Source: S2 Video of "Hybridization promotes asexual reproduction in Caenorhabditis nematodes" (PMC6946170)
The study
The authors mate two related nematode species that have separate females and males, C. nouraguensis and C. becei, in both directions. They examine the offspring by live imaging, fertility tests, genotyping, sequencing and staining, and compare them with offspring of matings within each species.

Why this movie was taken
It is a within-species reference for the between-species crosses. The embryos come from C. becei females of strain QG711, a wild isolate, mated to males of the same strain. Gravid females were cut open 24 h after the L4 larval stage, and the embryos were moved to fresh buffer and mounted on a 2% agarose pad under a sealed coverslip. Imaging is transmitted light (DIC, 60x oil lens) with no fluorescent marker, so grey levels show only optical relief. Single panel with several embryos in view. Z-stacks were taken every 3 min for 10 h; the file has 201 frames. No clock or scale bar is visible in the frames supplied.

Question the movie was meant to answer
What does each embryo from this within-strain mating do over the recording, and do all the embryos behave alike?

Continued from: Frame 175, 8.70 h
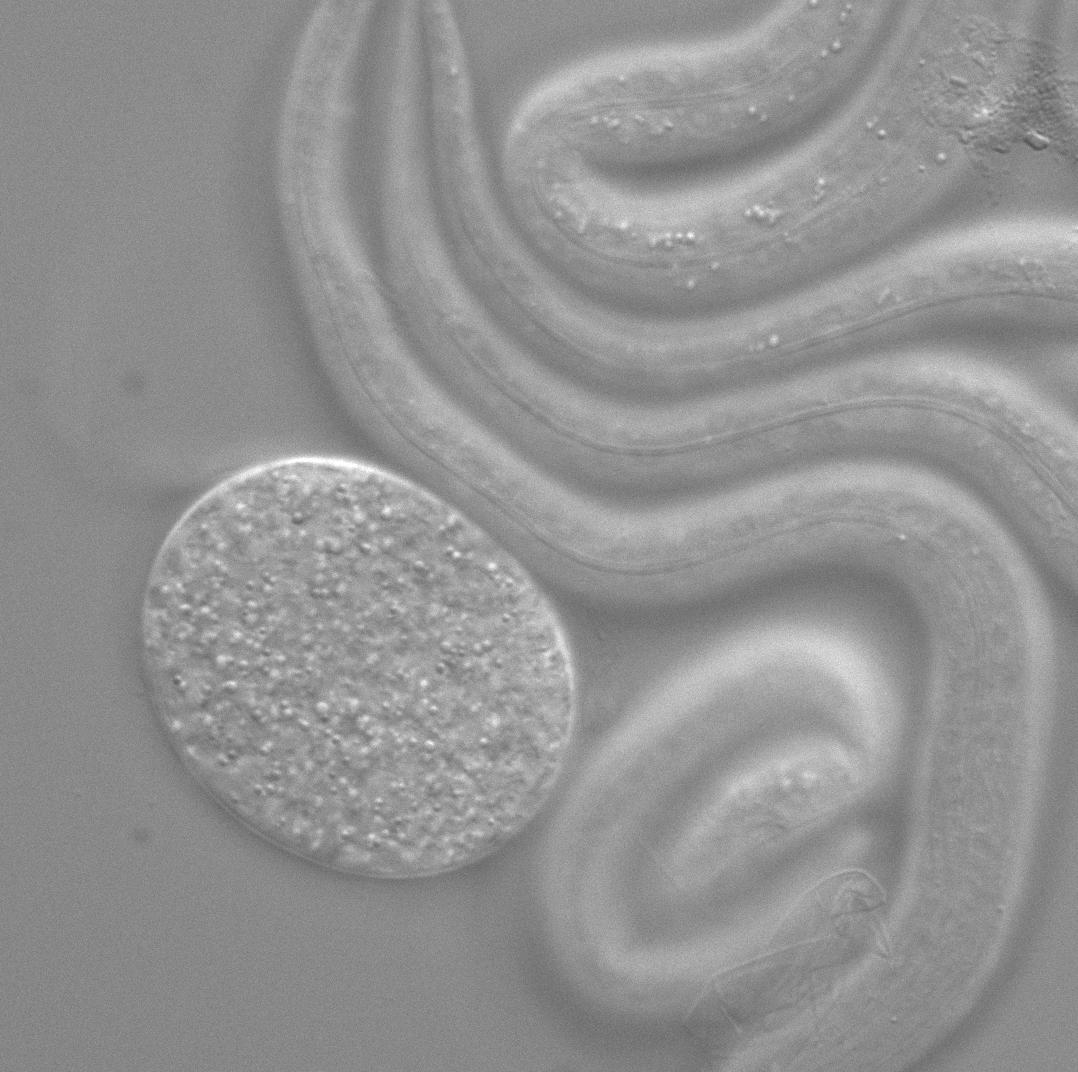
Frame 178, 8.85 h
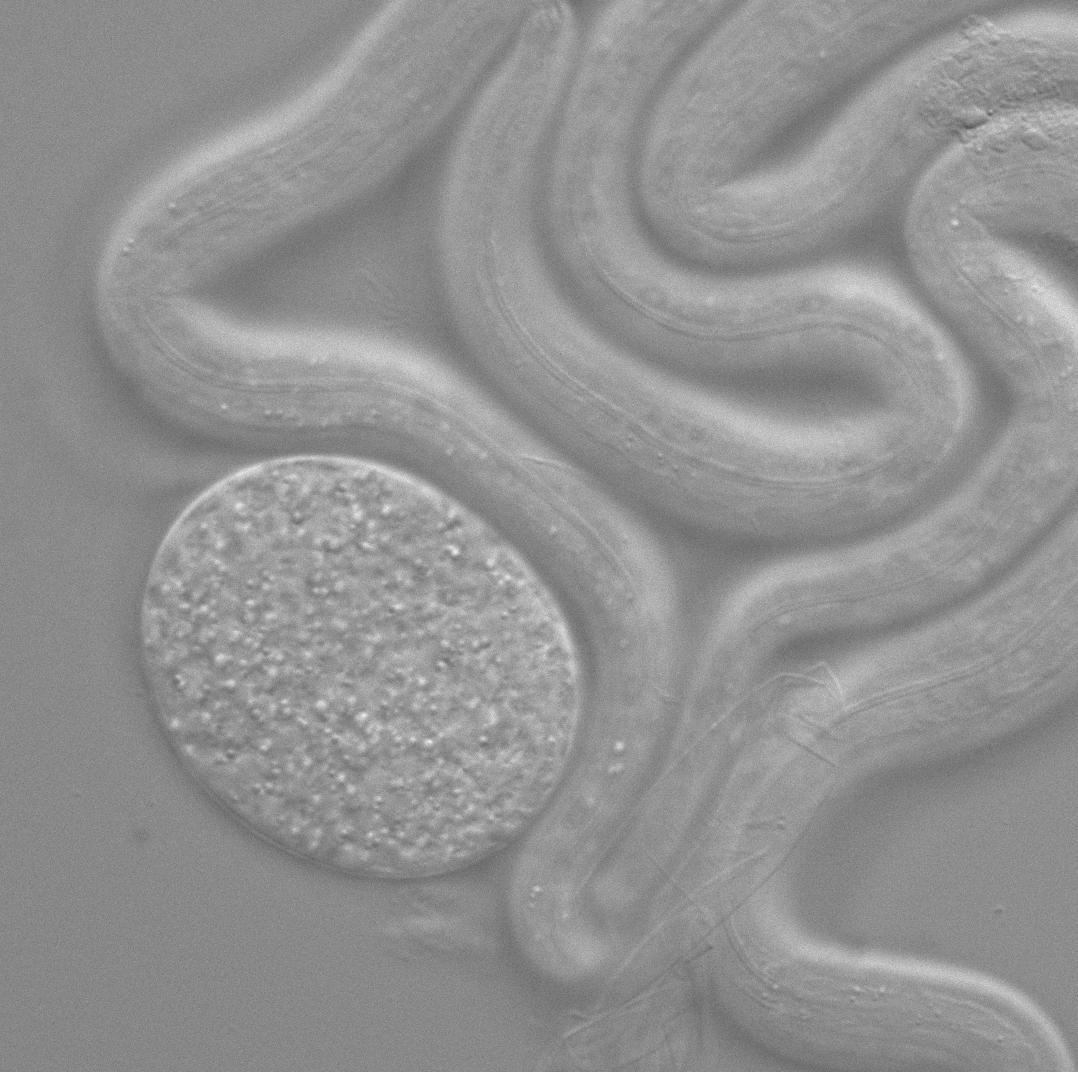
The last developing embryo, the lower right worm, has almost certainly hatched between 8.80 and 8.85 h. Up to 8.80 h it re-folds its long body inside a sharply bounded oval, even as free larvae crawl past. One 3-minute step later the oval is gone, and extended bodies run through its place among straight-creased membranes, which probably include its collapsed shell. Release thus looks abrupt after long confinement, as expected if a weakened shell gives way to body-wall muscle force, though the rupture is not captured. The crumpled membrane lay beside the intact oval at 8.75–8.80 h, so it was not this worm's own shell collapsing.

All four cleaving embryos have therefore probably hatched within about an hour of each other, showing one reliable programme with modest staggering. The fifth egg remains uncleaved and keeps its outline with a larva along its flank. Whether it was fertilized is unknown, so it cannot be counted as a failed embryo.

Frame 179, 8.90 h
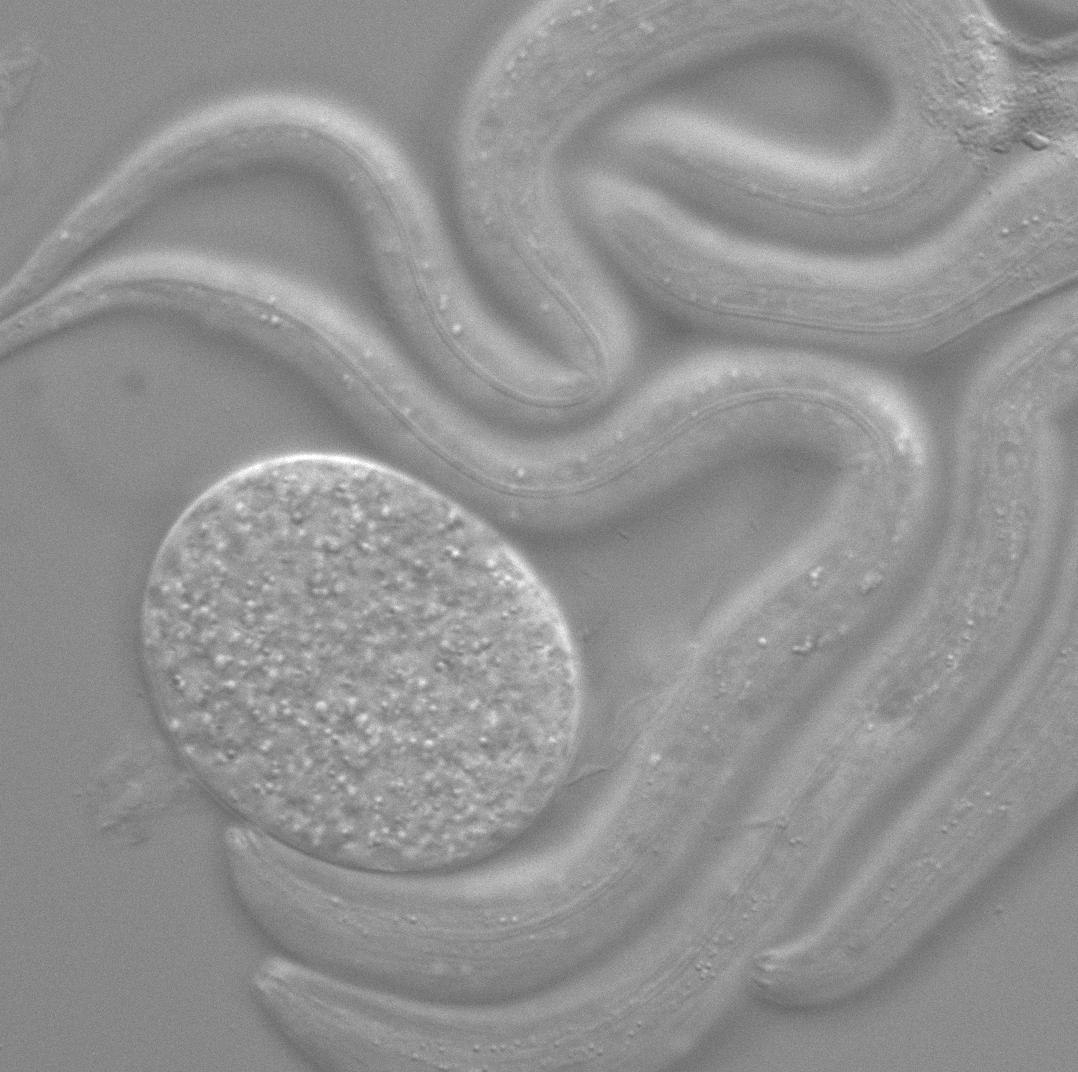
All the larvae now move freely, and their body-wall muscles have redrawn every posture in 3 minutes. No coiled worm or confining oval remains where the lower right embryo lay, which supports its hatching by 8.85 h. Three separate heads, each with a small mouth region, now lie beneath and beside the uncleaved egg, so at least three larvae are in view. A fourth may account for some of the folded bodies above, but they cannot all be matched to ends.

One larva can be followed from its head, curled beneath the egg, through several bends to a thin tail leaving the view. Paired flank lines, probably alae, run along its bends, and granules in the broader bodies are probably gut stores. The straight-creased membranes have left their previous place, as expected if crawling larvae dragged away empty shells.

The fifth egg stays uncleaved, undented and in place despite the larva along its lower edge, suggesting a firm covering, though contact force is unknown.

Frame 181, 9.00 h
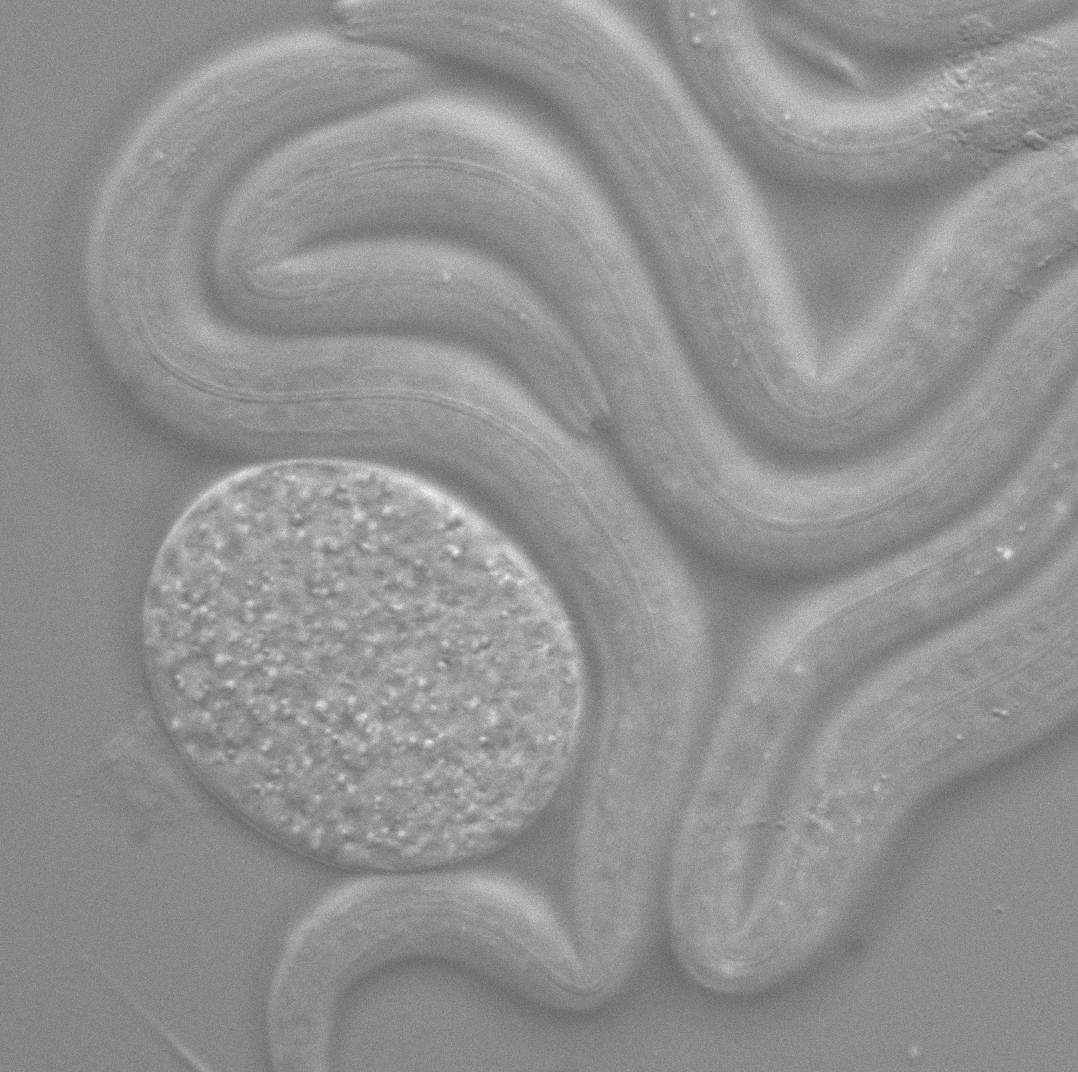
Body-wall muscle has turned the larvae around: at 8.95 h two thin tails trail past the top of the uncleaved egg while the front of each body runs out of view, yet by 9.00 h heads occupy that region. At least three front ends are now visible, one with a distinct mouth opening. Either the same larvae doubled back or others crawled in, and 3-minute sampling cannot tell which. Several bodies fold into hairpins sharper than ordinary crawling waves. In *C. elegans*, such deep bends (omega turns) swing the head back toward the tail, so similar turns could reorient these larvae, although crowding may also fold them.

One larva can be followed from its front end around the egg's upper and side flank to a kink and a narrowing rear beneath it. Its paired flank lines, probably alae, remain continuous through the curves.

The egg stays uncleaved and undented with this larva against it on several sides, further supporting a firm covering, which fits an arrested egg better than a soft oocyte without proving fertilization.

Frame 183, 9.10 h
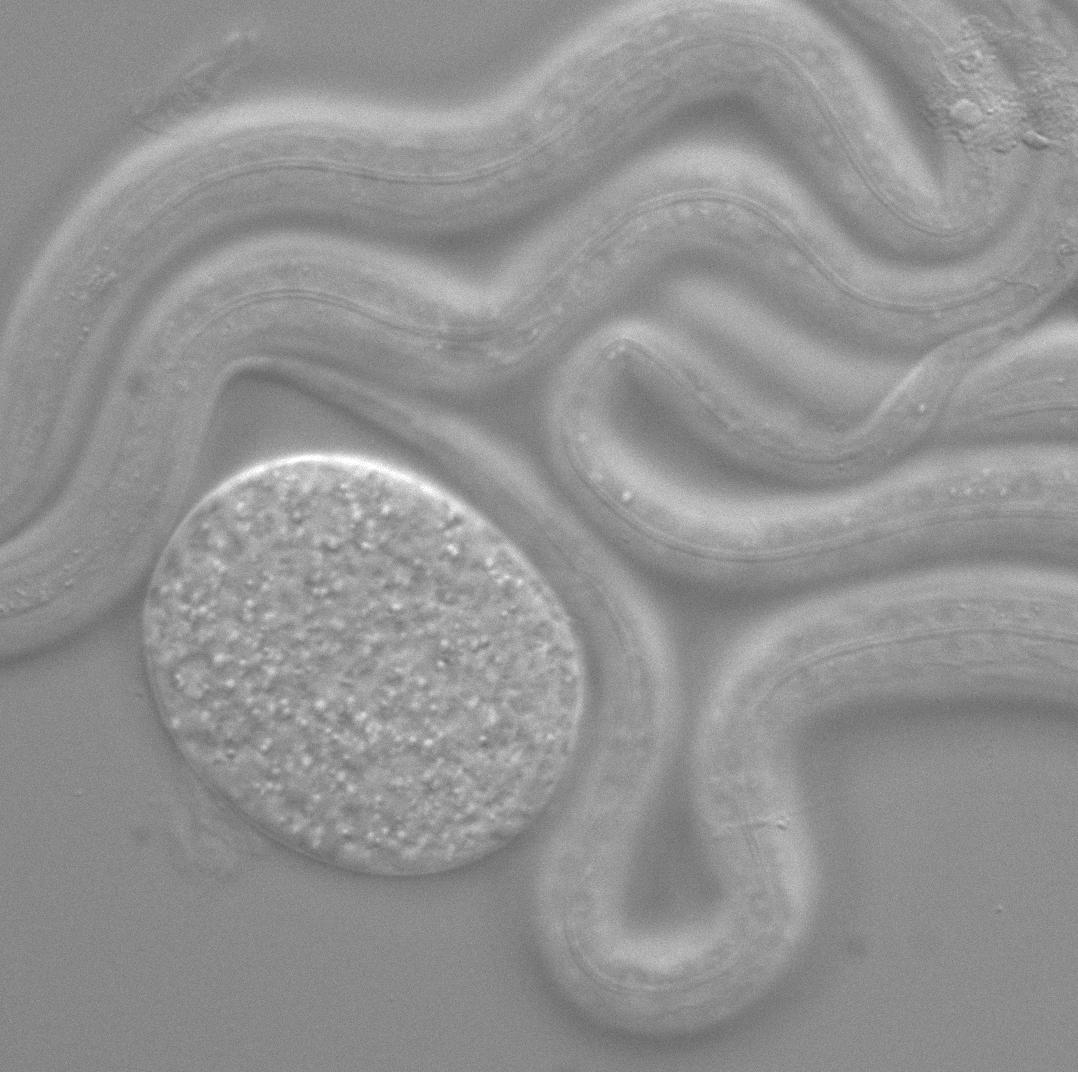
The larvae remain vigorous, and alternating body-wall muscle contraction rebuilds every posture between views. At 9.05 h two blunt heads lie near the uncleaved egg and three bodies taper toward whip-like tails, so at least three animals share the view. By 9.10 h those heads have gone, and two long bodies run side by side in matching shallow waves.

The hairpins of 9.00 h have opened and new ones have formed, so such folds are passing postures and not damage to body or cuticle. The Ω-shaped loop beside the egg lies toward a larva's rear, with its tail thinning along the egg's flank. In *C. elegans* omega turns the deep bend starts at the head and travels backward, so this could be a late turn, but the rear may simply be following a crowded path.

The egg stays uncleaved, undented and in place. Larvae and egg thus remain a clear contrast between completed development and none visible.

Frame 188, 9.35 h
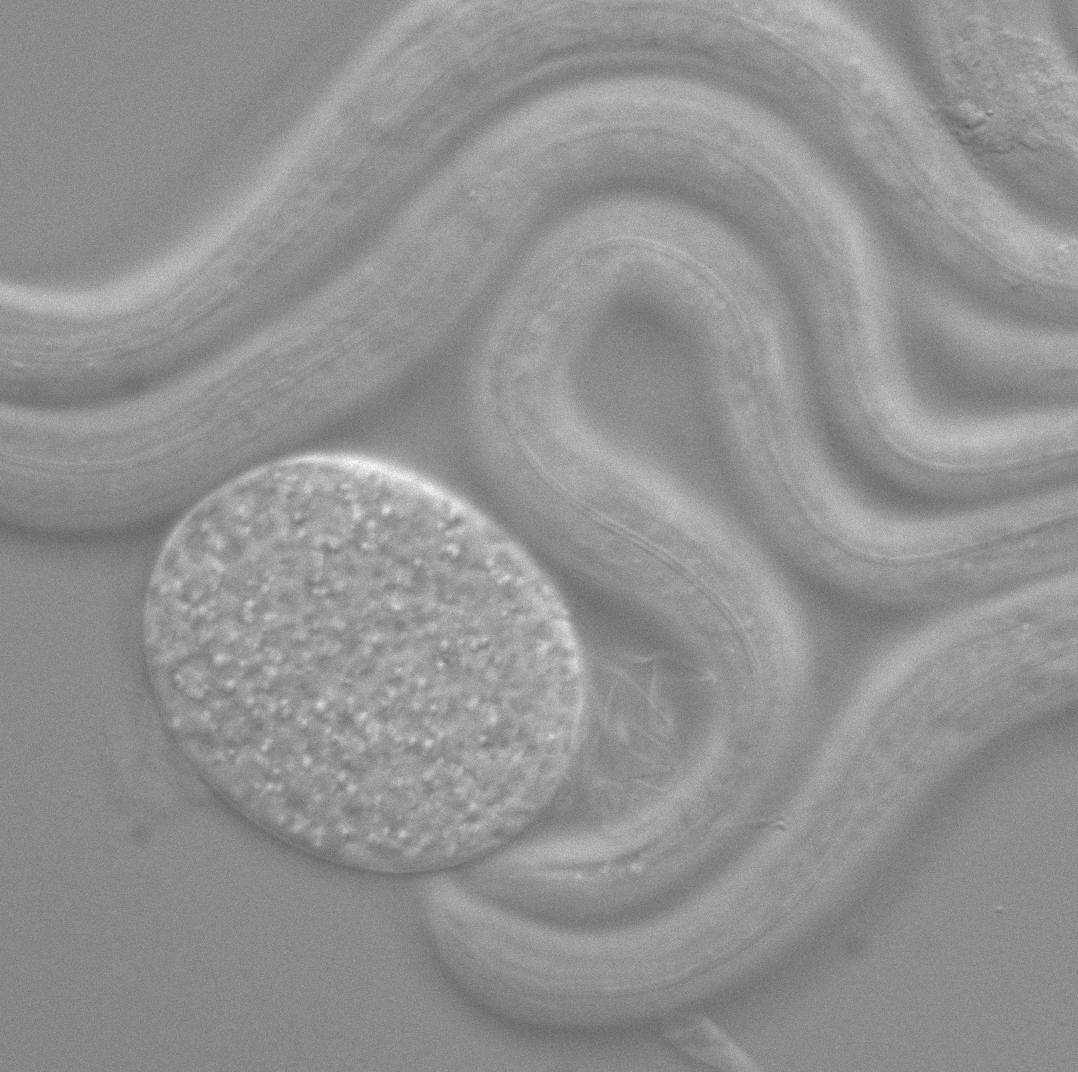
The larvae stay active, with body-wall muscle redrawing every posture at each 3-minute step and no sign of slowing half an hour after the last probable hatching. Folding comes and goes: several bodies bend back or hook by 9.20 h, long bodies lie side by side in places at 9.25 h, tight hairpins return at 9.30 h, and by 9.35 h broad nested waves dominate. At 9.25 h, a head points away above the uncleaved egg while a whip-like tail trails beneath it. Paired flank lines, probably alae, follow the S-curve beside the egg at 9.35 h without a break, as expected for flexible cuticle.

A sharply creased membrane now lies between that curve and the egg. It is probably empty shell, dragged there or uncovered as bodies moved away. A short transverse mark nearby holds its place while bodies cross it, supporting my 8.35 h correction that such marks lie outside the worms.

The egg stays uncleaved, undented and in place, so its arrest or lack of fertilization remains unresolved.

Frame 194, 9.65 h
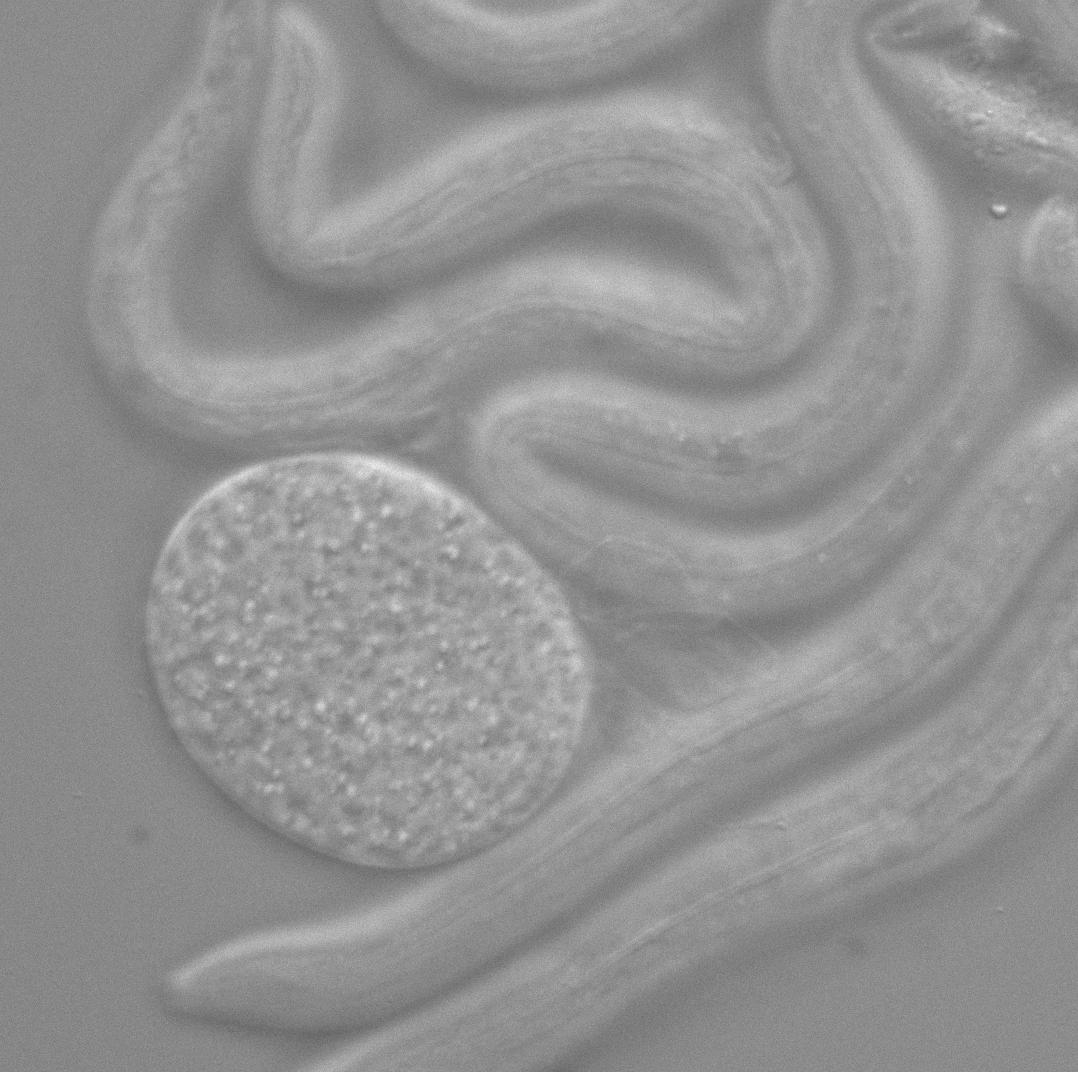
The larvae still swing their bodies around by alternating body-wall muscle contraction, with no sign of tiring about 50 minutes after the last probable hatching. At 9.40 h three front ends appear together, two around the uncleaved egg and one with a distinct mouth above it, while a whip-like tail trails nearby. At least three animals therefore share the view, and all four may.

Front ends repeatedly advance into the open space below the egg and withdraw, so the larvae reorient rather than travel steadily away. A blunt head lies there at 9.55 h, is gone at 9.60 h, and one is back by 9.65 h. Stacked hairpins form above the egg by then, as transient as earlier ones. Unfed *C. elegans* hatchlings halt development but keep moving; these larvae, in buffer without added food, may be similar, though this span cannot test arrest.

The creased membrane beside the egg is repeatedly covered and distorted by passing bodies, supporting loose shell. The egg remains uncleaved, with its granules in place.

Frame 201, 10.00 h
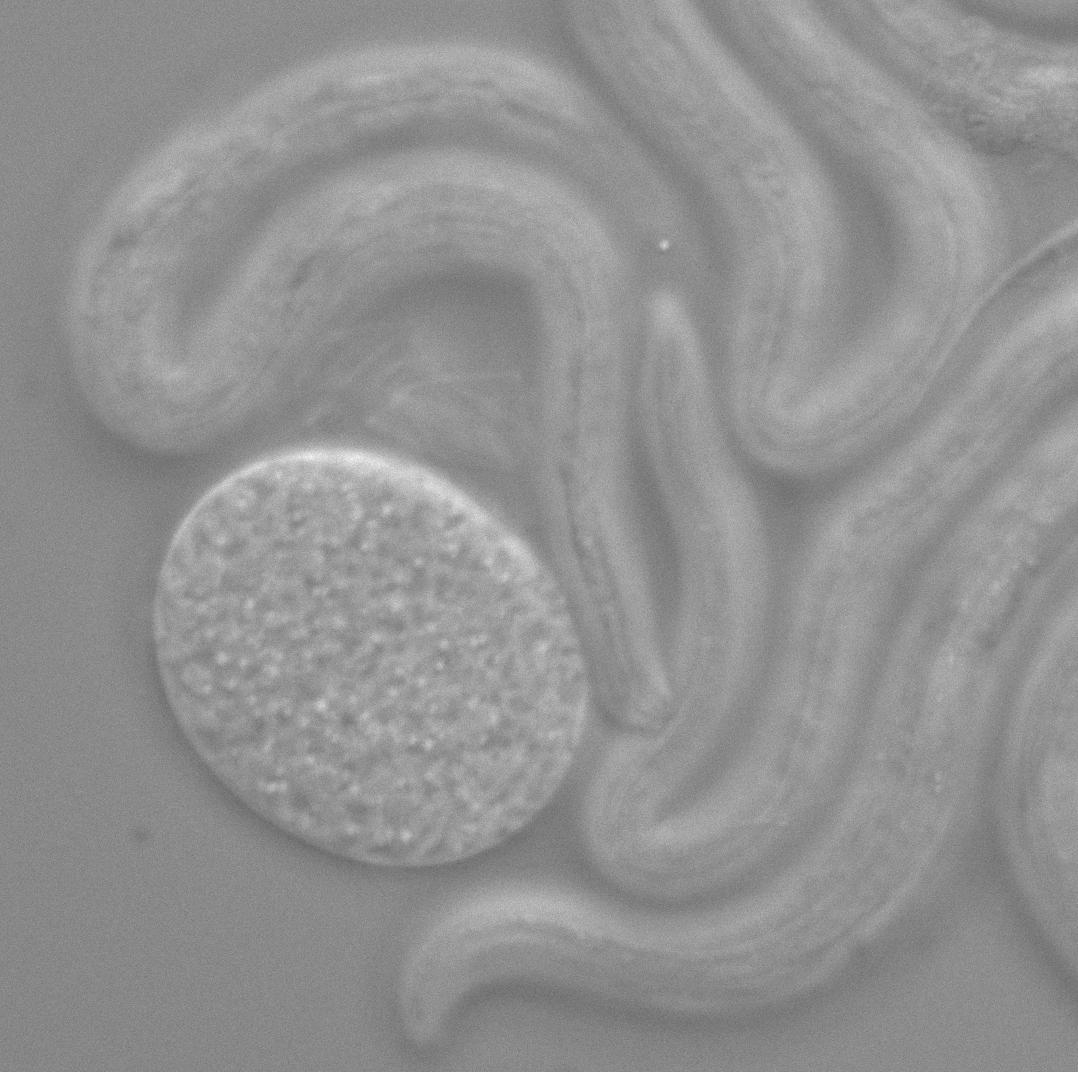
The larvae remain vigorous to the end of the recording, more than an hour after the last probable hatching, with body-wall muscle still bending every body into new hairpins and nested waves. At 9.75 h, four blunt ends surround the egg, one with a clear mouth. If all are heads, four larvae share the view, but they need not be the four hatched here, because at least one larva probably came from outside: two were already free at 7.95 h while three embryos were still coiled. At 10.00 h, one head lies along the egg's flank with a fine axial line leading back from its mouth, probably the pharyngeal lumen; pumping cannot be judged. Creased shell membrane lies above the egg, again displaced or uncovered.

The egg is still uncleaved after 10 h. Thus all four embryos seen cleaving apparently completed embryogenesis and hatched, staggered by about an hour: a consistent within-strain baseline, resting on four emptied shells more than on counts of larvae. The fifth differs throughout, but the movie cannot distinguish an unfertilized egg from early arrest, nor show whether these larvae become fertile adults.

